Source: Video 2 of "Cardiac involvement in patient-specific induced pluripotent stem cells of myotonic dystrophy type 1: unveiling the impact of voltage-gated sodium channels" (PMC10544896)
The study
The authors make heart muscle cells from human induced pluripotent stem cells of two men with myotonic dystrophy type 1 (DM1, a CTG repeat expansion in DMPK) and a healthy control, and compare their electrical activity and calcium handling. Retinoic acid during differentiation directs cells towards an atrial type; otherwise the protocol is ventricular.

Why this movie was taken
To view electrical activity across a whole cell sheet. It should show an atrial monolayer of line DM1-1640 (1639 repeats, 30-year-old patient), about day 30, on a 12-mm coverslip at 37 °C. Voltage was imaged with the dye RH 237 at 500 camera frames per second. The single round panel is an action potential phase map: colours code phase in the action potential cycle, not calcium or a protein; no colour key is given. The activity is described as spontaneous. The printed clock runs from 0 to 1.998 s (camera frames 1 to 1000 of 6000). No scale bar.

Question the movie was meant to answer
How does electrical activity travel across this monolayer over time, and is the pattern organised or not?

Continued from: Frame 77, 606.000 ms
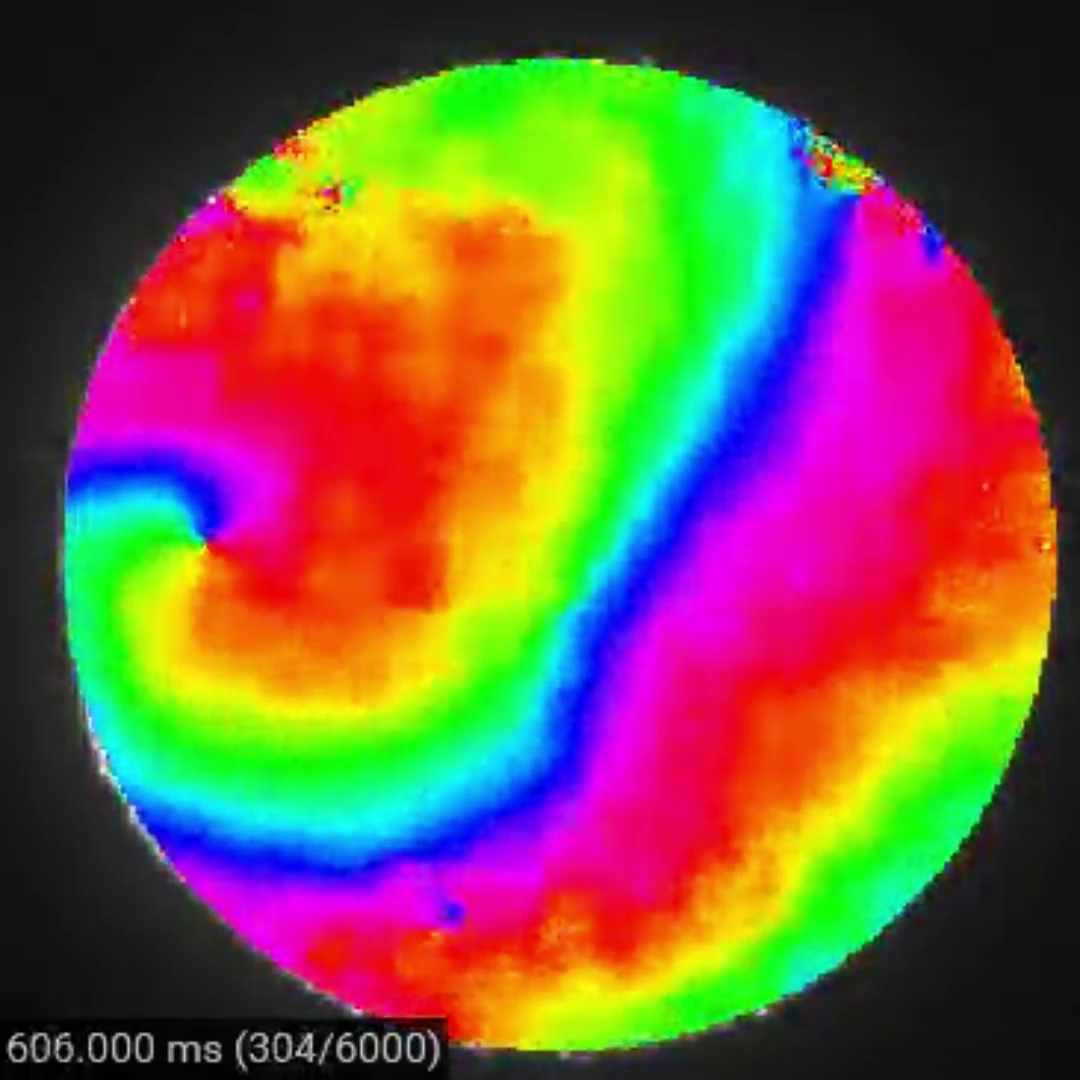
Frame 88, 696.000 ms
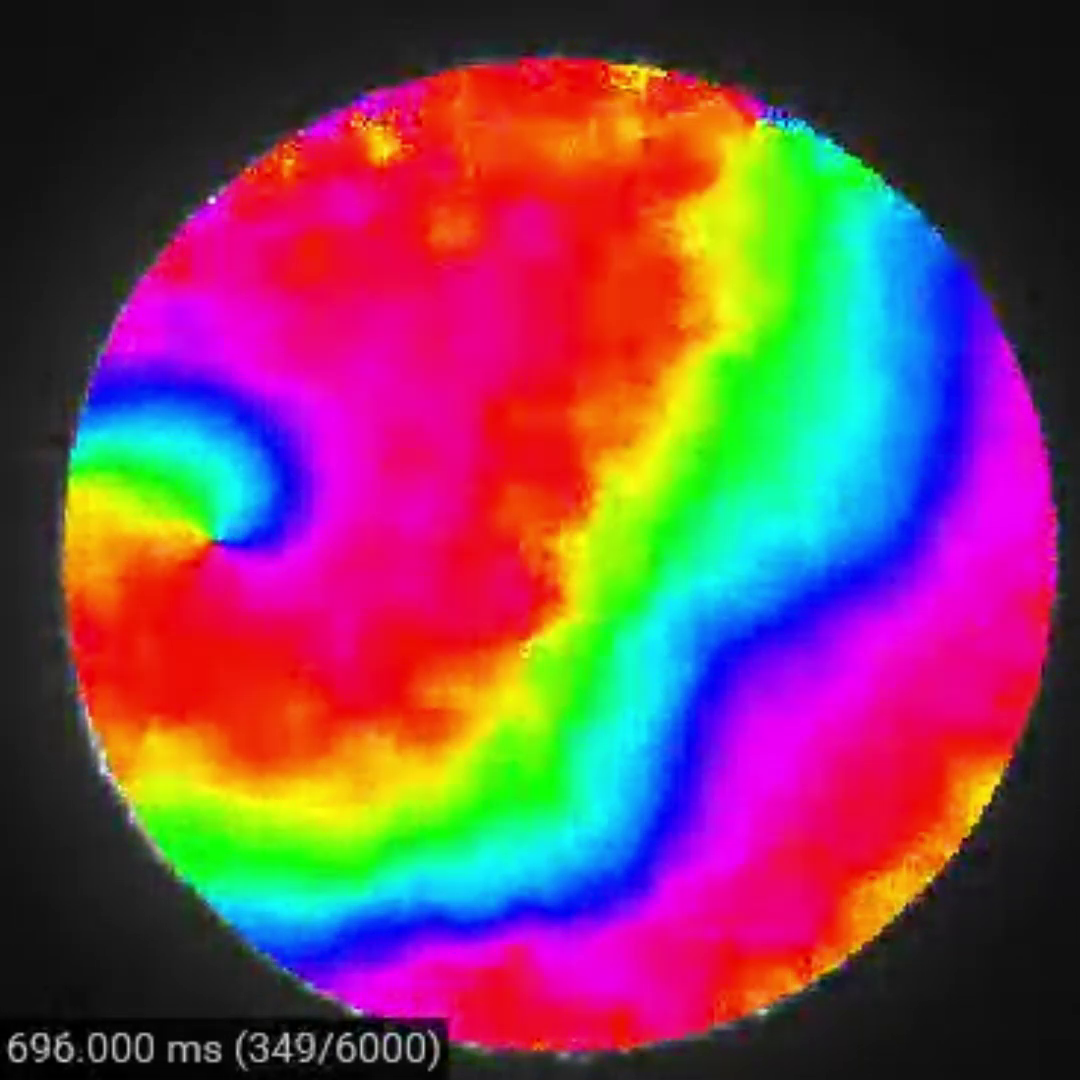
The spiral wave is starting its next circuit along the same route: the short arm in the pocket breaks out toward the sheet's interior, as at 264 ms, about 0.43 s later. Its attachment swings another quarter turn clockwise around the nearly fixed tip. The front bows into an arc, advancing about 1 mm (1–1.2 cm/s on the 12-mm assumption). Unlike the first passage, this one crosses the pocket slowly but without an evident stall or a second phase convergence, suggesting that the early block was transient.

The detached wave becomes more uneven. On the side beyond the pocket its front covers over 2 mm (about 2.5 cm/s) and outruns its recovery tail, so the active band widens there. Near the centre and on the opposite side it manages only about 1–1.3 cm/s, deepening a kink between fast and slow regions. The front nevertheless stays continuous, so local coupling or alignment probably delays conduction without breaking the wave.

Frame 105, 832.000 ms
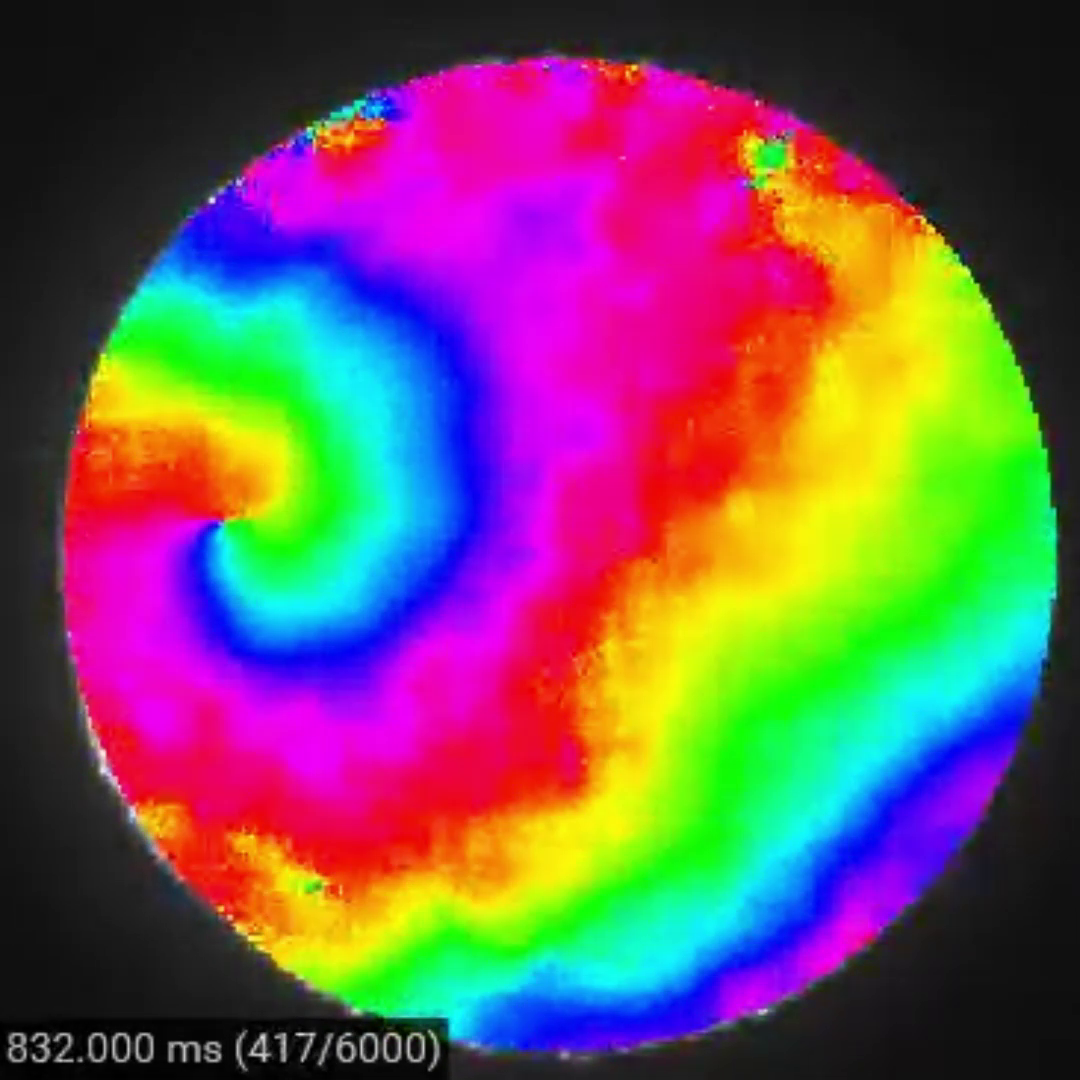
The spiral wave is now repeating the sweep it made around its pivot at 400 ms, about 0.43 s later, so re-entry looks stable rather than wandering. Around the nearly fixed tip, the front's attachment swings another third of a turn clockwise. The inner front accelerates as before, from roughly 1.2 to 2 cm/s on the 12-mm assumption, supporting the idea that falling curvature and better-recovered tissue speed it up.

The detached wave straightens: its fast side has run out at the margin, while the central lag catches up at about 2 cm/s. A concave stretch of front is expected to speed up, because many active cells converge their current on few; the earlier delay was therefore probably local. Near the lower margin it still crawls at about 1 cm/s.

One thing has changed since 400 ms: the fronts are now about 6 mm apart instead of 4–5 mm. This matches the longer interval between them, 0.43 s after one of 0.33 s. The wave that came early still crossed the sheet at nearly the usual speed, so most cells probably recover within 0.33 s and the slower rhythm leaves them time to spare.

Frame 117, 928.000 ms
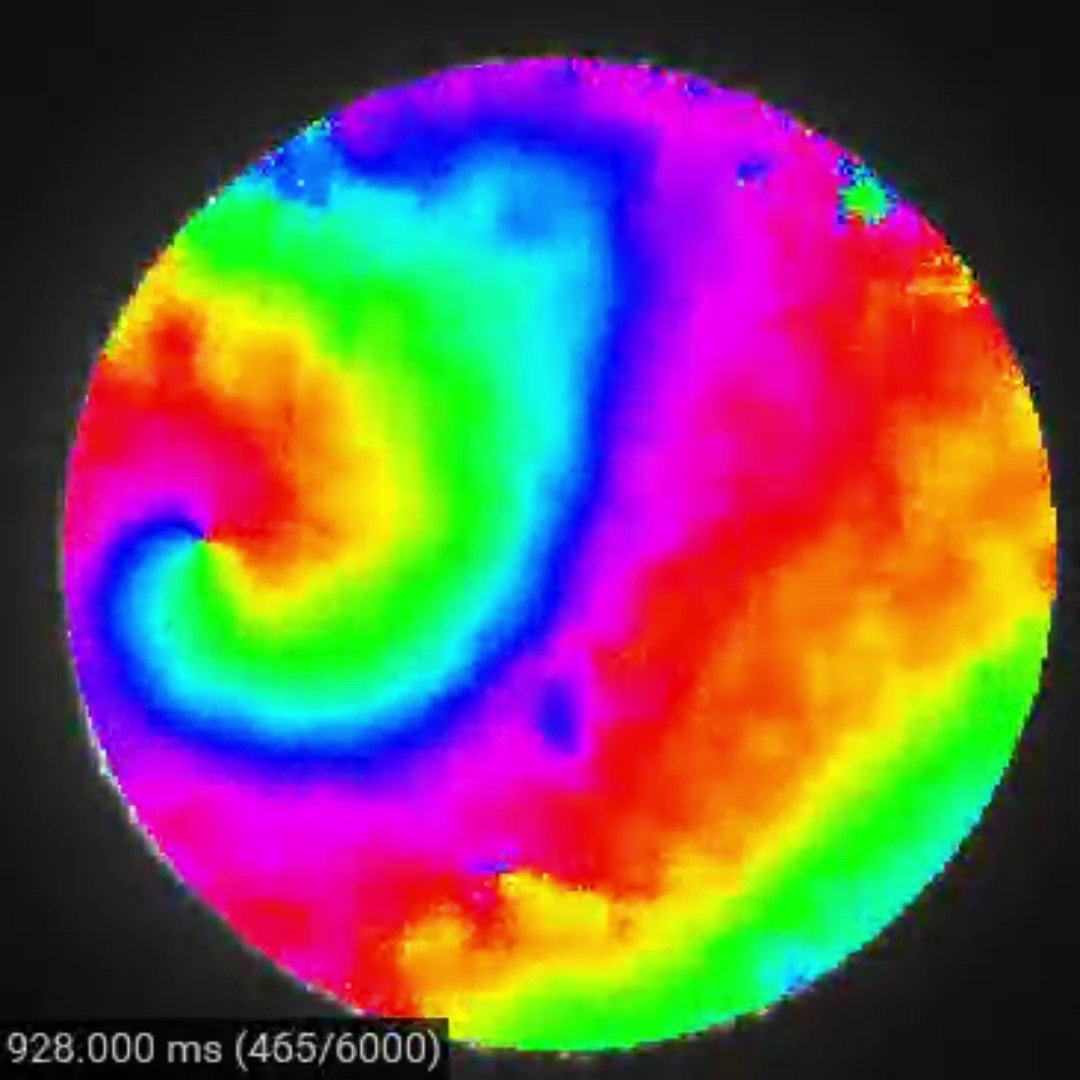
The spiral wave is pushing its next wave across the sheet as its predecessor dies. The detached wave's front disappears at the far margin, probably because no excitable cells remain ahead of it, and only its recovering tail stays. Around the tip, which shifts by at most 0.3 mm, the front's attachment swings roughly another quarter turn clockwise, so the circuit keeps its pace.

Conduction is again uneven. On the 12-mm assumption, the front moves about 1.2 cm/s on the side away from the pocket, about 1.6 cm/s toward the centre and over 2 cm/s beyond the pocket, where it bulges into a corner and the active band widens. The same region was fast in the previous cycle, so a lasting tissue property, such as better coupling or cell alignment, is likelier than chance differences in recovery.

Near the pivot, the front is within about 0.5 mm of the margin, and the pocket cells are again late in their cycle, probably regaining excitability.

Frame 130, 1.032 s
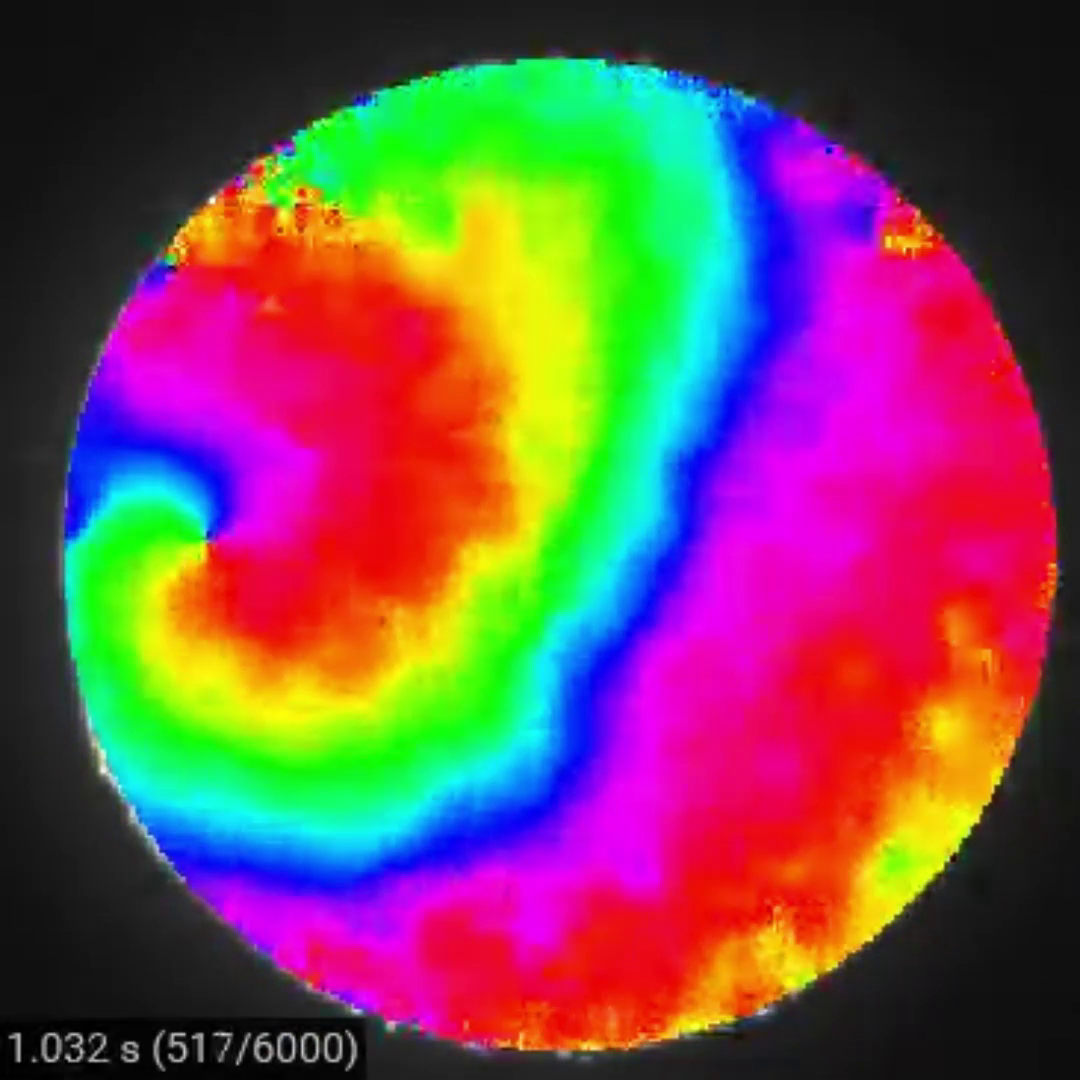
The spiral wave has now completed a second full turn through the pocket: the sheet again resembles its state at 606 ms, a little further along, because the circuit took about 0.41 s. Re-entry is therefore sustaining itself at a fairly steady pace. The front meets the margin nearest the pivot and splits, probably because no cells lie beyond to carry it. One short arm stays attached to the nearly fixed tip and enters the pocket, swinging about a quarter turn clockwise. It moves at roughly 1 cm/s on the 12-mm assumption, with no stall or second phase convergence, consistent with pocket cells that have had time to recover.

The larger piece travels outward as a detached wave, at about 1.5 cm/s on the side beyond the pocket but nearer 1.1 cm/s around the centre. The same central tissue slowed the last wave to about 1 cm/s, so the lag returns almost unchanged although that wave followed a shorter cycle. This points to the tissue itself, with recovery adding little. At the far margin, the previous wave's tail is fading as those cells probably finish repolarising.

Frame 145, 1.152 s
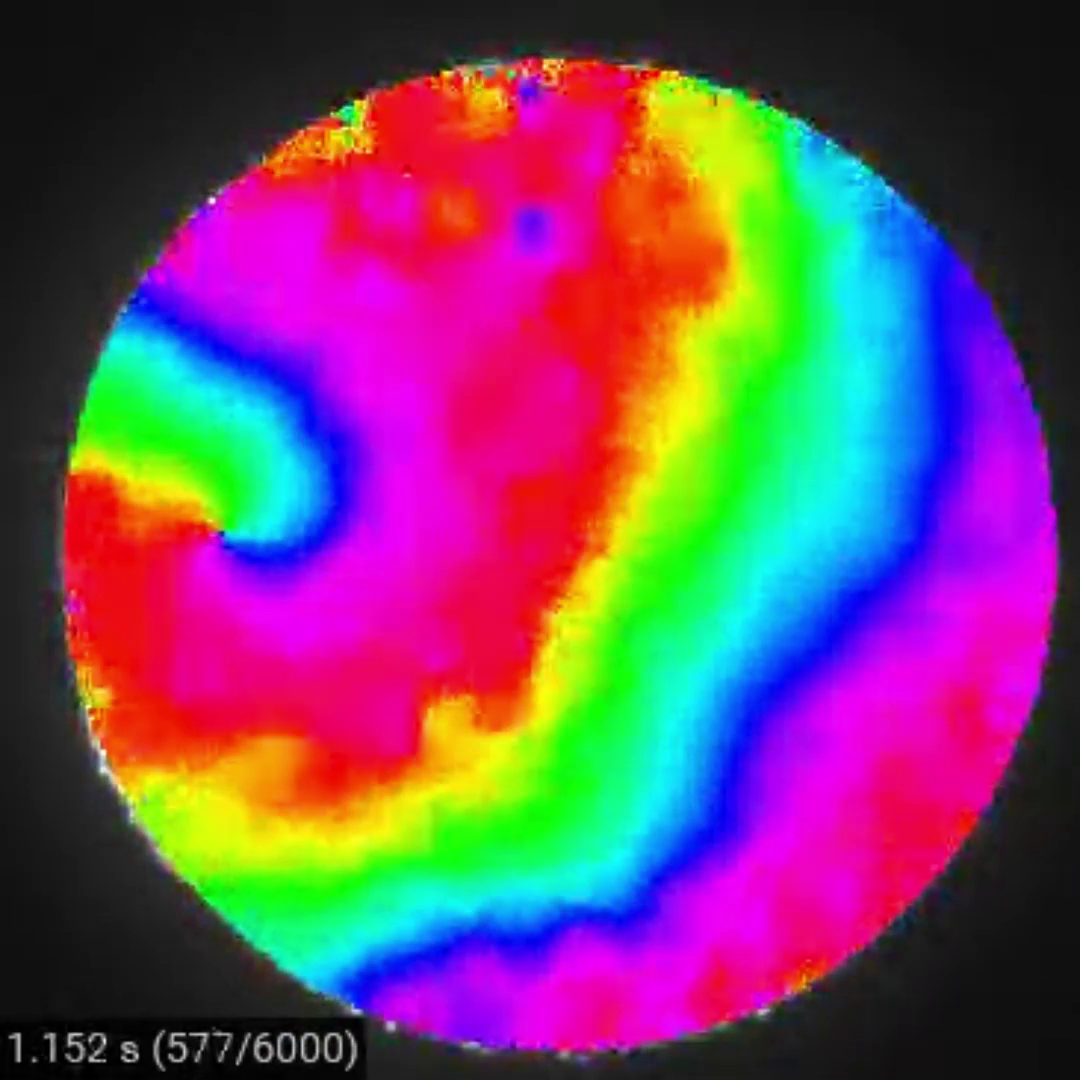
The spiral wave breaks out of the pocket for a third time, starting its third circuit about 0.41 s after the last breakout. Its attachment swings roughly 0.3 of a turn clockwise around the nearly fixed tip. The front advances steadily by 1.4–1.6 mm (about 1.2–1.3 cm/s on the 12-mm assumption), again without a stall, so only the first passage met an evident delay.

The detached wave repeats its uneven course: about 1.8 cm/s beyond the pocket, where the active band widens, but about 1.1 cm/s near the lower margin. The kink between fast and slow regions returns, further evidence for fixed differences in coupling or cell alignment. The last wave's tail has cleared at the far margin, so most cells there are late in their cycle before the next front arrives, probably leaving an excitable gap that helps keep re-entry stable. A small spot ahead of the inner front shifts phase early but does not spread, so it is probably noise rather than a competing focus.

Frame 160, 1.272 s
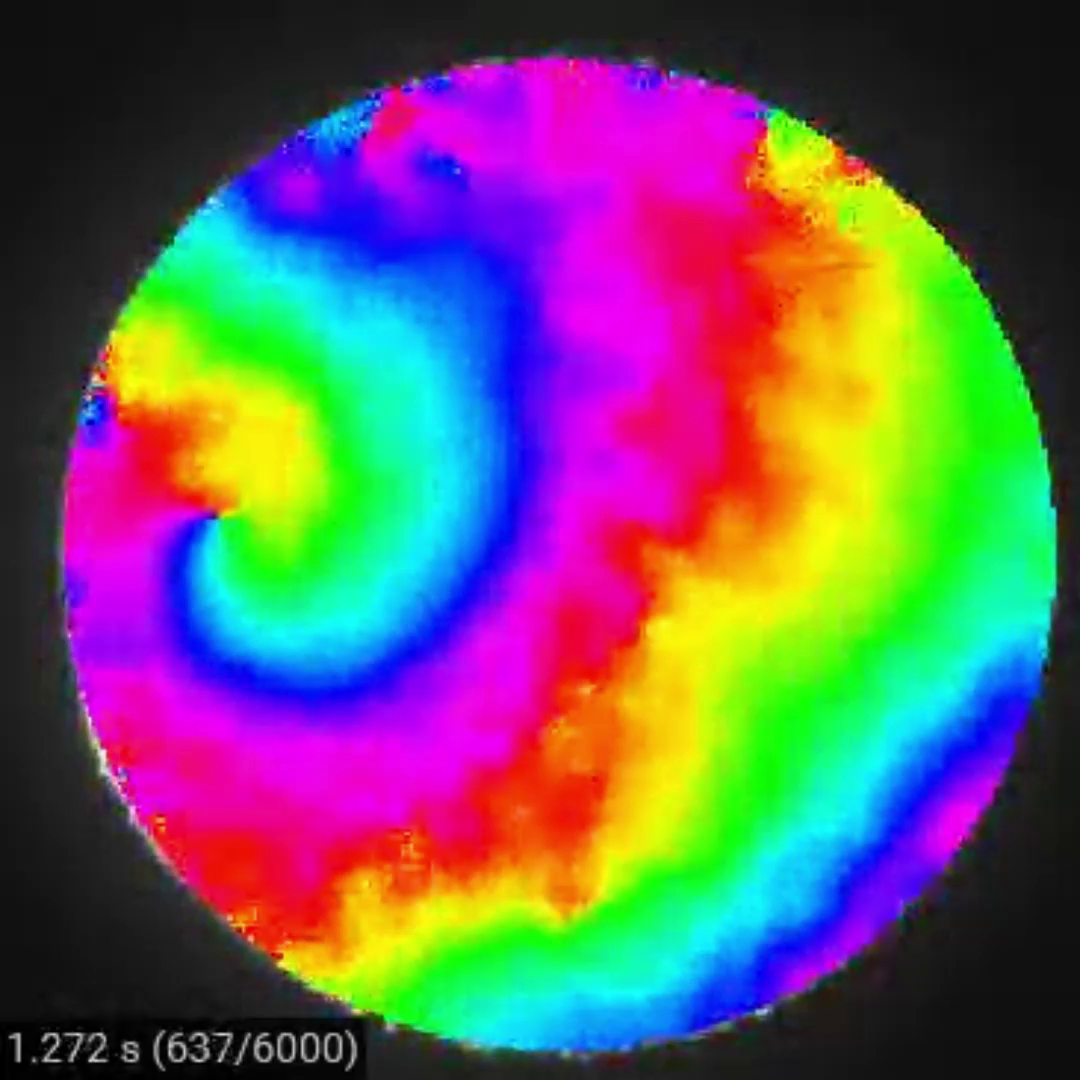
The spiral wave is carrying its third circuit around to the opposite side of the pivot. It is slightly further along than at 400 or 832 ms, because this wave followed the last by about 0.41 s. The front's attachment swings just over a quarter turn clockwise, while the tip shifts by only about 0.2 mm. On the 12-mm assumption, the inner front speeds up to about 1.7–2 cm/s toward the centre and beyond the pocket, and its active band widens, but it travels nearer 1.3 cm/s on the opposite side.

The detached wave runs out of tissue beyond the pocket, leaving only a strip of far margin to excite. Its central kink catches up at nearly 2 cm/s and straightens, as in the last circuit, again fitting convergent current in a concave front.

Flickering spots ahead of the inner front launch no wave of their own. In other cardiac tissue, fast re-entry suppresses slower pacemakers; that may be happening here, though this sheet could simply lack an active one.

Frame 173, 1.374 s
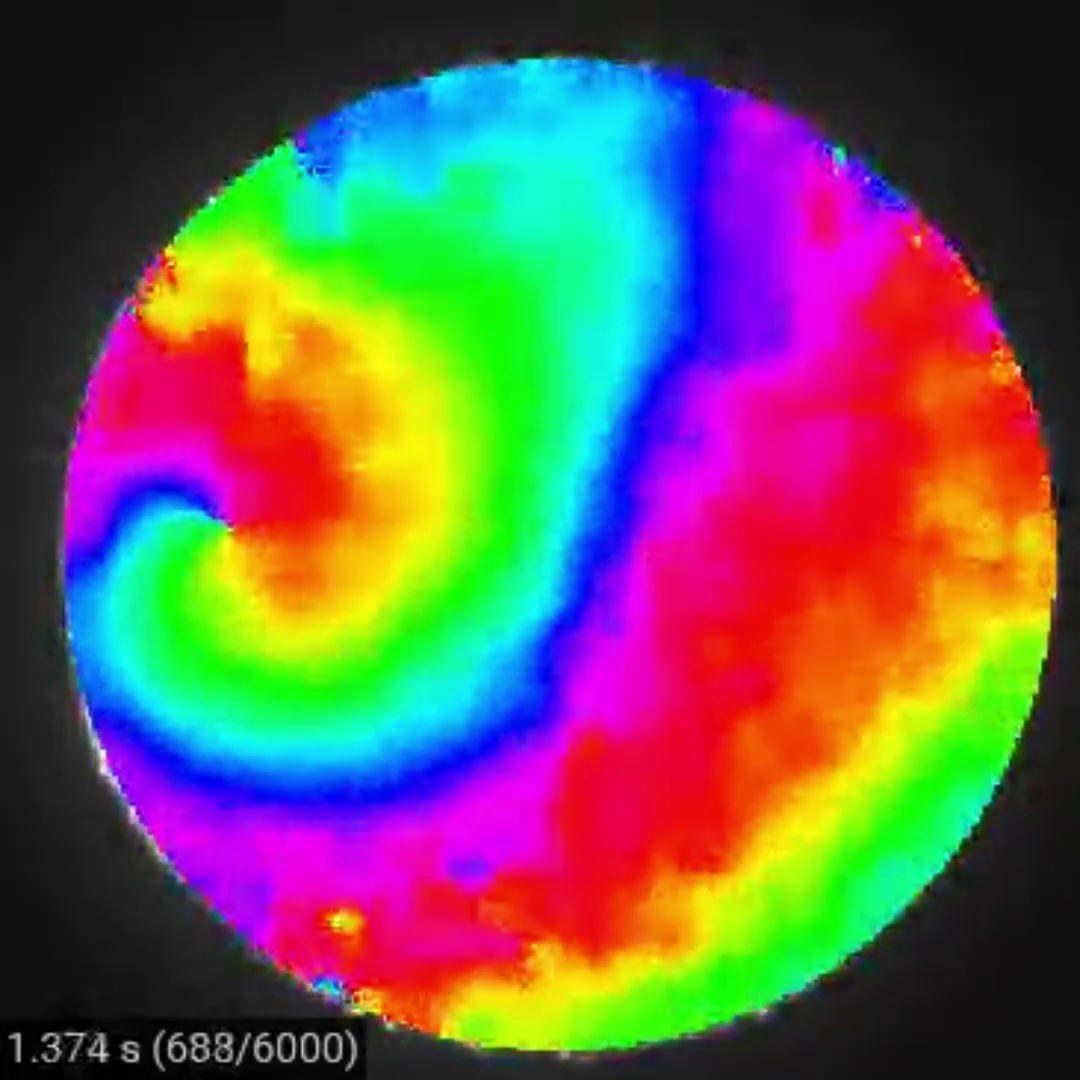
The spiral wave is meeting the margin nearest its pivot again and beginning to shed its next wave. The front reaches that edge and divides: a short arm stays on the tip, facing pocket cells late in their cycle, while the longer part sweeps outward. The tip moves by only about 0.2 mm as the attachment swings just over a quarter turn clockwise. The sheet resembles 928 ms but is about 40 ms further along, because the wave now returns after about 0.41 s; conduction itself has not visibly sped up.

On the 12-mm assumption, the front covers 2 cm/s or more beyond the pocket, reaching the margin there, but only 1.2–1.3 cm/s toward the centre and on the opposite side. The bend between fast and slow tissue therefore reappears for a third time, reinforcing a lasting difference in coupling or alignment.

The preceding wave's front dies at the far margin, leaving recovering cells behind it, so the waves follow one another without colliding.

